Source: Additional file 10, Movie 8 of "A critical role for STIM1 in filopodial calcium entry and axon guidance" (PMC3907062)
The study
The authors culture spinal neurons from Xenopus embryos and study STIM1, a calcium sensor protein of the endoplasmic reticulum (ER), in the growth cone, the motile tip of a growing axon. They test what STIM1 does in calcium signalling and axon guidance.

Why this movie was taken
To follow STIM1 protein in a living growth cone while its internal calcium stores are emptied. The neuron expresses YFP-tagged Xenopus STIM1. The movie is a single greyscale panel, presumably the YFP channel (brighter means more tagged STIM1); it does not report calcium. The related still figure also used co-expressed mCherry to mark the cell's shape, but no separate mCherry panel is seen here. Filming starts in 1 mM calcium; the bath is then changed to calcium-free medium with CPA, a blocker of the ER calcium pump, and a label "0 mM Ca2+/ CPA" is printed in the later frames. Frames are 2 s apart, with a printed clock running from 0 to 538 s. No scale bar is visible in the frames checked.

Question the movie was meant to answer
Does the distribution of tagged STIM1 in the growth cone change when the solution is changed, and if so, where and when?

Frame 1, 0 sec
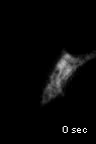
This growth cone is the motile tip of a Xenopus spinal axon, and its ER extends out of the axon shaft as a continuous membrane network that stores calcium. The ER pump SERCA keeps this store filled against a steady leak. STIM1 spans the ER membrane and senses the store with a lumenal calcium-binding domain. In other cells, STIM1 with calcium bound stays dispersed through the ER; when the store empties it oligomerises and gathers at ER–plasma membrane junctions, where it opens Orai channels and calcium enters to refill the store. CPA will block the pump so the leak goes uncompensated, and calcium-free medium will prevent refilling, so the experiment asks whether STIM1 redistributes here too.

In 1 mM calcium, with stores presumably full, the growth cone holds tagged STIM1 in a diffuse, mesh-like pattern, as expected for a protein spread through ER. The signal continues dimly into the axon, is strongest in the broad part of the growth cone near the axon neck, and fades toward the far end. The brighter patches blend into the mesh and probably reflect denser ER or greater thickness; small dark gaps may be organelles that exclude ER. I see no clear, isolated puncta, so this is the resting baseline.

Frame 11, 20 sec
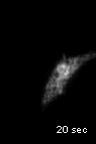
The growth cone is still in 1 mM calcium with no CPA label, so these changes show how much its ER moves at rest. Within seconds the tagged STIM1 pattern reshuffles while the overall distribution holds: densest near the axon neck, a mesh toward the far end. ER tubules are probably sliding and rejoining; in other cells, motors and growing microtubule ends, which STIM1 can ride through EB1, drive this.

Near the neck, the STIM1-rich ER has drawn away from the outer corner, leaving a thin spike, and has gathered into a compact patch that now looks like a ring around a dimmer core. The ER may be wrapping an organelle, though a chance arrangement of tubules is possible. A dark gap beside it persists, which supports an excluded organelle. At the far tip a faint, thin process has emerged since about 14 s, probably a filopodium or fine ER-containing extension.

This patch is not evidence of store depletion, and no lasting scattered puncta have formed.

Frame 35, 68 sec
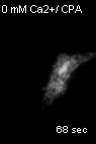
The bath has just become calcium-free with CPA: the label is absent at 66 s and first appears now, so by the label the pump block is at most about 2 s old. With SERCA inhibited, the store should begin to lose calcium through its leak, but in other cells this takes tens of seconds to minutes. STIM1 is therefore probably still largely calcium-bound, and the growth cone shows no scattered puncta at its edges or far end.

The main changes came before the switch. The STIM1-rich ER near the axon neck lost its ring within about 8 s, then condensed by 44–60 s into a smaller, brighter core, now elongated along the growth cone's axis. Dimmer STIM1 meanwhile spread back into the outer corner, probably as ER tubules or the cell margin re-extended. Because this core formed in 1 mM calcium, it probably reflects ER packing or local thickness rather than depletion-driven clustering.

The ring's rapid loss favours a chance tubule arrangement over a stable organelle wrap.

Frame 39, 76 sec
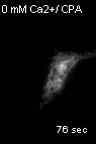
About 8–10 s after the label appeared, the growth cone is still remodelling its ER rather than clustering STIM1. Tagged STIM1 remains a connected mesh, with no scattered puncta at the margins, so the store has probably not emptied enough to trigger oligomerisation.

The largest change is at the axon neck. An open loop of STIM1-bearing ER there closes by about 72 s, and the ER narrows into a thin, dim axonal strand. Tubules have probably bundled, or the neck itself has narrowed; without a visible cell-shape marker I can't tell which. Cone and axon also jolt slightly together at 76 s, perhaps as fluid is exchanged, so the last 2 s should be read cautiously. A faint spike reappears at the outer corner from 74 s.

The dense core shortens into a compact node with a strand toward the neck, without clearly brightening, which fits tubules rearranging. Beyond it, dark gaps open in the mesh, probably organelles or ER-free cytoplasm. A small brighter spot there since about 70 s stays joined to the mesh, so it may be a tubule junction; I wouldn't yet call it a punctum.

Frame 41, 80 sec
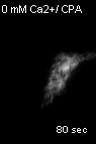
About 12–14 s after the label, the growth cone is still reshuffling its ER, with no sign of depletion-driven clustering. Tagged STIM1 stays in a connected mesh, without scattered puncta at the margins, so the store has probably not yet fallen far enough to make STIM1 oligomerise widely.

The dense node loses its separate strand toward the neck by 78 s, and by 80 s it merges with a broader, STIM1-rich band extending that way. The axonal ER also widens again. Such quick reversal favours tubules bundling and spreading over a lasting constriction of the neck, although a focus change could contribute. STIM1 thins at the outer corner and the spike there fades, probably as ER or the cell margin withdraws.

The small spot I noted at 76 s does not persist; a broader patch farther out is brighter instead, which supports a transient tubule junction. At the far end, the ER resolves into two faint strands, probably separating tubules.

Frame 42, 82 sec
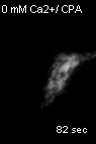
About 14–16 s after the label, the growth cone is still rearranging its ER within the range seen at rest, with no sign that STIM1 is clustering. The compact STIM1-rich core near the axon neck loses its sharp peak and spreads into a smoother band along the growth cone's axis. That is the opposite of what oligomerisation should do, and it supports the idea that the core is a local heap of ER tubules or a thicker region, not a depletion-driven cluster.

Just beyond the core, a dark gap becomes better defined, probably an organelle or ER-free cytoplasm. Farther out, the mesh now encircles another small gap, and the two faint strands at the far end no longer separate cleanly, so they were probably a passing tubule arrangement. STIM1 remains a connected network without isolated puncta at the margins. The store has probably not fallen far enough, though calcium is not measured here.

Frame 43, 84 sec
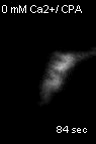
The growth cone shows no convincing STIM1 redistribution over these 2 s, about 16–18 s after the label. Its fine ER mesh and dark gaps blur out everywhere at once while the whole cone and its axon shift together, so a focus and position jump, perhaps from the solution change, is the likeliest cause. Real ER fragmentation or STIM1 release would be unlikely to erase detail uniformly and displace the axon in the same instant.

What survives the blur is the coarse layout: STIM1 remains densest in the core near the axon neck, a second STIM1-rich area lies farther out, and the signal fades toward the far tip. The two areas now look more separate, but blurring of the mesh between them could do that, so I wouldn't call it clustering. No bright puncta stand out, though small or faint ones could be hidden here. Whether the store has begun to empty remains unresolved until the fine ER pattern is visible again.

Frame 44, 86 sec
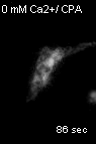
The growth cone's ER is still a connected STIM1-bearing network about 18–20 s after the label. The mesh and its dark gaps sharpen again within 2 s, which supports a brief focus loss at 84 s: ER that had fragmented would be unlikely to rebuild the same layout so quickly. The gap just beyond the core and the smaller encircled one farther out resemble those at 82 s, so they probably mark organelles or ER-free cytoplasm that persisted through the blur.

The second STIM1-rich area resolves into strands joined to the core, so its apparent separation was blur. The core again has a compact bright peak, but similar ones formed before depletion; sharper focus or tubule packing explains it as well as early oligomerisation. No scattered puncta line the margins.

Cone and axon have shifted together, too fast for growth. A separate fluorescent body entering at the field edge fits that displacement and is probably another labelled structure or debris, not shed STIM1.

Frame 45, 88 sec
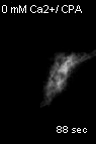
The growth cone still shows no depletion-driven STIM1 clustering about 20–22 s after the label. The compact peak in the core, which I left open at 86 s as possible early oligomerisation, relaxes within 2 s into a wedge-shaped band running toward the axon neck, with a small dim gap opening inside it. Depletion-induced clusters would be expected to persist or grow while the store stays empty, so tubule packing, perhaps sharpened by focus, is the better explanation.

The ER keeps its broader layout: the dark gap just beyond the core persists, probably an organelle or ER-free cytoplasm, and the STIM1-rich strand junction farther out remains joined to the mesh. That spot is worth following, but it is not an isolated punctum, and the margins show none.

Cone and axon shift together again, and the separate body leaves the field in the same direction, supporting movement of the whole preparation rather than growth or steering.

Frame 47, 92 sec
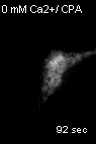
The growth cone's ER cannot be followed continuously into this frame: the recording probably has a break between 90 and 92 s. At 90 s the layout still holds, and STIM1-bearing strands outline the gap beyond the core as a rounder compartment, consistent with an organelle. By 92 s the ER pattern matches the previous frame only about as well as patterns a minute or more apart (correlation 0.55, against at least 0.84 between neighbouring resting frames), the cone outline has changed, and the axon has moved by a different amount. Tubules sliding in 2 s would be exceptional; an unrecorded pause around the solution exchange is likelier, though a mechanical jolt or a new focal plane could add to it. The printed clock may therefore understate the time in CPA, and I wouldn't read the difference as a response completed in 2 s.

After the break, the STIM1-rich core is broader and lies at the outer corner, while ER in the neck forms loops leading to a thin axonal strand. A faint filament extends from the narrowed far end, probably a filopodium or retraction fibre. There are still no scattered puncta. The strand junction I was following is no longer recognisable. The corner enrichment must persist to count as redistribution.

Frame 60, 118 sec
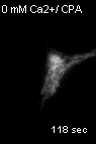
About 50 s after the label by the printed clock, or longer if the break hid a pause, the growth cone still carries STIM1 in a connected ER network, but that network is becoming simpler and more drawn out. The STIM1-rich core stays at the outer corner throughout, so the enrichment I wanted to follow at 92 s has lasted. It changes shape, though: a branched ridge at 96–100 s gathers into a compact cap by 114 s, then loosens slightly. This resembles the resting core, so ER packing or local thickness explains it better than oligomerisation, and no scattered puncta line the margins.

The tagged protein also reaches past the core. A thin process stands out from the outer corner from about 102 s and persists, probably a filopodium or retraction fibre, and a faint arc of STIM1-bearing ER or cell margin bows out beside it at 106–114 s. The signal marks STIM1 in or along the process; it does not show calcium entry there.

In the neck, the ER loops give way after 104 s to two strands around a dark gap, one following the concave edge. Tubules have probably bundled, perhaps along microtubules under tension. The cone body narrows slightly as well. The small gap near the outer margin fills in by 110 s, so an organelle there has moved or tubules have covered it.

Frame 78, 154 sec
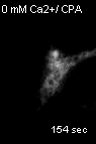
About 86 s after the label by the printed clock, the growth cone produces its first reasonable candidate for a STIM1 cluster, at a time when depletion is plausible. The corner core narrows from 130 s, stretches along the cone by 142 s and loosens at 148 s. By 154 s it has split into a compact round spot at the outer corner and a dimmer patch beneath it. Oligomerised STIM1 at an ER–plasma membrane junction could look like this, but so could tubules packed or seen end-on. It has to persist, and no matching puncta line the margins.

The ER in the cone body opens into a coarser mesh, with gaps emerging from 130 s and one sharply round by 154 s, probably around organelles. The neck's two strands loosen into a mesh, re-form and end as a chain of loops, so the simplification I described at 118 s was temporary. STIM1-bearing ER also fills the base of the thin far-end process, probably as tubules extend into it.

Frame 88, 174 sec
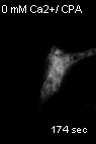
The growth cone's STIM1 candidate weakens but does not disappear, about 106 s after the label by the printed clock. The corner spot is strongest around 154–156 s, elongates by 158 s, and dims from 166 s as a dark gap opens beneath it; by 172–174 s its local contrast is down by roughly a third to a half, and it remains as a smaller spot at the corner. A second bright streak nearer the cone body appears at 168–170 s and disperses by 174 s, leaving STIM1 spread more evenly through the upper cone. A spot that stays near one place for some 20–30 s while changing shape could be an ER–plasma membrane cluster losing protein or a heap of tubules loosening. The resting core lasted at least as long in 1 mM calcium, so persistence alone cannot decide. No comparable spots line the margins.

Around 168–170 s the ER bulges into a rounded lobe at the axon's base, then flattens again, while looped ER persists in the neck. Farther out, the ER shows straighter lengthwise strands, especially along the outer margin, probably drawn out along microtubules. The round gap loses its neat outline, so any organelle there has moved or its ER wrapping was loose. STIM1-bearing ER thins at the base of the far-end process.

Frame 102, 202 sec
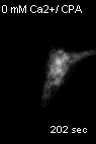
About 134 s after the label by the printed clock, the growth cone's STIM1 becomes more concentrated in the cone body and sparser toward the far end. From 184 to 192 s the denser mesh favours the side beside the axon neck. Between 198 and 202 s a compact bright spot appears in the upper cone, with two dimmer patches trailing distally. Depletion is plausible by now, and STIM1 at junctions on the upper or lower cell surface would look internal in this view, so early clustering is possible. Rapid tubule packing or a focus change could also produce it. The older corner spot has faded meanwhile. The margins still lack scattered puncta.

The far-end change is more gradual: by 198–202 s the STIM1-bearing ER narrows to a dim, looped strip along the outer margin, and the outer part of the cone holds a smaller share of the STIM1 signal than at rest. ER has probably withdrawn toward the cone body, or the cell itself has narrowed or thinned there. In the neck, the loops close into a more even strand, as they have before.

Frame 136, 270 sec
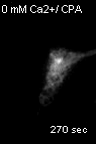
The growth cone gathers STIM1 into one compact peak by about 202 s after the label on the printed clock, but still not into scattered puncta. The spot from 202 s dissolves into mesh by 214 s, so that one was brief. A broad central enrichment then re-forms by 236 s and becomes a patch nearer the axon neck by 246–248 s. It stays there, tightening by 258 s into a spot that is brighter at 270 s. Holding one place for more than 20 s while the store should be emptying makes STIM1 clustering plausible here. Yet one internal spot, similar in contrast and persistence to the resting core, could equally be packed or thicker ER, and the margins remain free of lasting puncta.

STIM1-bearing ER also spreads into a broad wedge at the axon's base, while the axonal strand beyond it narrows, probably as tubules spread and bundle. At the far end, the dim ER strip widens by 270 s into a loop around a dark gap, perhaps an organelle, so its narrowing at 202 s was reversible. A thin process trails from the far end beyond it from about 254 s.

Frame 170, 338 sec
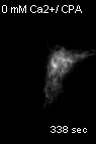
About 270 s after the label by the printed clock, the growth cone holds a compact STIM1 spot that has stayed in nearly one place for about 50 s. The 270 s peak loosens by 282 s into streaks along the cone, and from about 288 s STIM1 condenses farther from the neck: first a curved, two-lobed band at 292 s, then a spot that is sharp by 304–316 s, holds at 326 s, and at 338 s is dimmer and joined to a neighbouring patch but still present. That stability under pump block suits STIM1 oligomers held at a membrane junction. It does not prove them, because the resting core kept its place for longer than this in 1 mM calcium. The margins still lack lasting scattered puncta.

Just beyond the spot, STIM1-bearing ER surrounds a round gap from 282 to 316 s, probably an organelle, before mesh covers it. A thin process appears at the outer corner by 314–316 s and, though fainter, is still there at 338 s, probably a filopodium that carries or is lined by tagged STIM1. The far end's loop collapses by 282 s, and a broader dim mesh later replaces it.

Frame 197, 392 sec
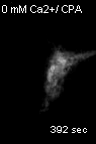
The growth cone keeps its one STIM1-rich spot in nearly the same place until about 390 s, so it has now lasted some 100 s by the printed clock, the longest-lived fixed enrichment so far. It broadens by 348–356 s, tightens again at 364 s, loosens into an oval by 374 s and is compact once more at 378 s. By 392 s it is drawn into a streak along the outer side of the cone. Such fixed, lasting enrichment is what STIM1 held at an ER–plasma membrane junction could give, but the constant reshaping also fits a dense, anchored heap of ER tubules. The resting core was followed for most of the 90 s before the break, so I cannot call its lifetime new. The cone still does not break up into scattered puncta.

A second STIM1-rich patch forms at the outer corner by 356 s, and a patch lies nearer the axon neck at 392 s, perhaps the same ER shifted. Small round gaps open and close in the mesh between, probably as organelles move.

Tagged STIM1 also extends farther into thin processes. The one at the outer corner persists throughout, and at the far end STIM1-bearing ER reaches into a process by 374 s and remains there, bent at its tip. Tubules have probably extended into it, so depletion has not stopped ER movement.

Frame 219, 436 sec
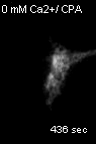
The growth cone shifts its STIM1-rich ER toward its outer side by about 368 s after the label on the printed clock, still without breaking into lasting scattered puncta. The patch near the axon neck broadens by 406 s, splits in two by 414 s, and gathers toward the outer margin by 418–422 s, ending as a streak there. Farther out, the earlier outer streak shortens into a compact spot by 406–422 s, dims at 428 s, then draws out again. This outer-side enrichment has now lasted over 40 s, and a position near the cell edge would suit STIM1 at ER–plasma membrane junctions. Its changing shape still fits mobile, packed tubules equally well.

Tagged STIM1 reaches farther into fine processes than it did at rest. The process at the outer corner lengthens by 414 s and thickens at its base by 420–436 s, and a second spike leaves the outer side at about 424 s and persists; both are probably filopodia. In young hippocampal dendrites, new filopodia also carry STIM1 puncta (PMC7813759). The bent far-end process straightens into a blunt strand and shortens, so ER has probably withdrawn there or the process has retracted. STIM1-bearing ER surrounds a rounded gap beside the outer spot by 436 s, probably an organelle.

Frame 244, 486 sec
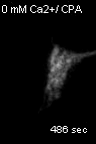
The growth cone spreads its STIM1 more evenly by about 418 s after the label on the printed clock, so the outer-side enrichment I favoured at 436 s did not last. The streak near the axon neck loosens into mesh by 444 s, the brightest parts hold a smaller share of the signal, and the edge gains on the interior, from about 0.45 to about 0.5 of its brightness. STIM1-bearing ER has probably moved outward, or the cone has flattened so that its centre is less thick. A small spot at the outer margin, visible from 444 to 460 s, is gone by 470 s. Its place would suit an ER–plasma membrane junction, but its loss while the pump stays blocked fits mobile, packed tubules better.

From 472–478 s small STIM1-rich spots stand out, one central and one at the axon's base, and both remain at 486 s. Several small spots are closer to the expected depletion response, but they are still joined to the mesh and brief so far.

The outer side spike lasts to about 472 s and is gone by 478 s. The process at the outer corner shortens to a stub by 456–464 s and then re-extends as a finer spike. At the far end, the blunt strand gives way to a fine process that bends outward, probably a filopodium, so the growth cone's edge is still motile.

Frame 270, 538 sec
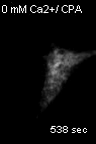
The growth cone ends about 470 s after the label by the printed clock with STIM1 more evenly spread than at rest, and without the lasting scattered puncta expected from depletion. Its edge has stayed near half as bright as its interior, against about 0.43 at rest, and the STIM1-bearing area is larger. From 512 s STIM1 fills the base of the far-end process, and by 538 s it forms a broad taper there, while a wedge widens at the axon's base. Tubules have probably extended, or the cell has flattened; a shape marker would be needed to tell.

The two spots from 486 s do not hold: the central one disperses by 494 s and the one at the axon's base by 504 s. A streak at the concave margin at 504 s is gone by 512 s. Small bright spots near the margin are about twice as common as at rest, but most last a single frame, which fits shifting tubules or noise better than stable STIM1 clusters. A central enrichment re-forms by 530 s and tightens into a short streak at 538 s, too late to test.

A side spike is present again from about 500 s and the corner process stays short, so fine protrusions continue to come and go. Near the outer corner, ER rims a gap from 520 s onward, probably an organelle. The store has probably emptied by now, though calcium was not measured. Small or dim clusters could hide within this dense mesh.

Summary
STIM1 spans the ER membrane and senses stored calcium. In other cells, store depletion makes it oligomerise and gather at ER–plasma membrane junctions, where it opens Orai channels for refilling; in another cell type, calcium-free medium with CPA moved STIM1 to surface puncta alongside Orai (PMC9414478). Here, the same treatment should have drained the store while preventing refilling.

In 1 mM calcium, the growth cone carried STIM1 in a mobile mesh, densest near the axon neck, with one compact core. The solution label first appears at 68 s. The field jolted and blurred at 76–88 s, and between 90 and 92 s the pattern changed far more than any 2 s of ordinary movement allows, so the recording probably has a break and the clock may understate time in CPA. Afterwards the core lay at the outer corner, one spot there was strong at 150–165 s then faded, and central spots followed; the longest held nearly one place from about 288 to 390 s. Tagged STIM1 reached farther into thin processes at the outer corner and far end, most clearly at about 380–450 s. From about 430 s it evened out, the edge gaining on the interior. Tubule movement probably drove much of this.

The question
The movie answers this partly. STIM1 distribution does change after the switch, in three ways: the core sits on the outer side after the break; thin processes hold more STIM1, from under 0.5% of the signal at rest to about 2% at 380–450 s, falling back by 480–500 s; and edge brightness rises from about 0.43 to 0.50 of the interior late on. The expected lasting scattered puncta do not appear: bright spots of the core's contrast are no more frequent than at rest, and the extra small spots near the margin late on mostly last one frame. Dim puncta could be missed in this mesh. The modest outward shift would suit STIM1 moving toward the surface, but ER extension, filopodial growth or flattening would look the same, and the break means the first change cannot be timed. Without a calcium readout, shape marker or vehicle control, this one cell neither establishes nor rules out a depletion response.

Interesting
1. STIM1 repeatedly condensed into one internal peak, before and during pump block, with similar contrast; the spot at about 288–390 s stayed put for some 100 s, while a resting peak held one place for up to 86 s of the 90 s before the break. It may be a hub of packed ER, or STIM1 clustered on an upper or lower surface. I favour packing, with moderate confidence. Imaging an ER-membrane marker alongside STIM1, with TIRF and an ER calcium sensor, would separate these.

2. Tagged STIM1 appeared in fine processes that come and go: at the outer corner from 102 s, faint or absent around 180–300 s, back from about 314 s and longest at 414–438 s, with a side spike at 424–472 s and again from 500 s. At rest only short spikes were seen. STIM1 in filopodia could place calcium entry near the moving edge; in other work STIM1 and EB proteins link ER to growing microtubule ends (PMC7090928). I am fairly sure of the signal, but not of its cause. A membrane marker, labelled microtubules, an EB1-binding-deficient STIM1 and a mock solution change would test this.

3. STIM1-bearing ER repeatedly bordered rounded gaps, including 282–316 s and near the outer corner at 520–538 s. These might be mitochondria or vesicles contacting ER. Confidence is low; organelle dyes with super-resolution imaging, or correlative electron microscopy, could identify them.

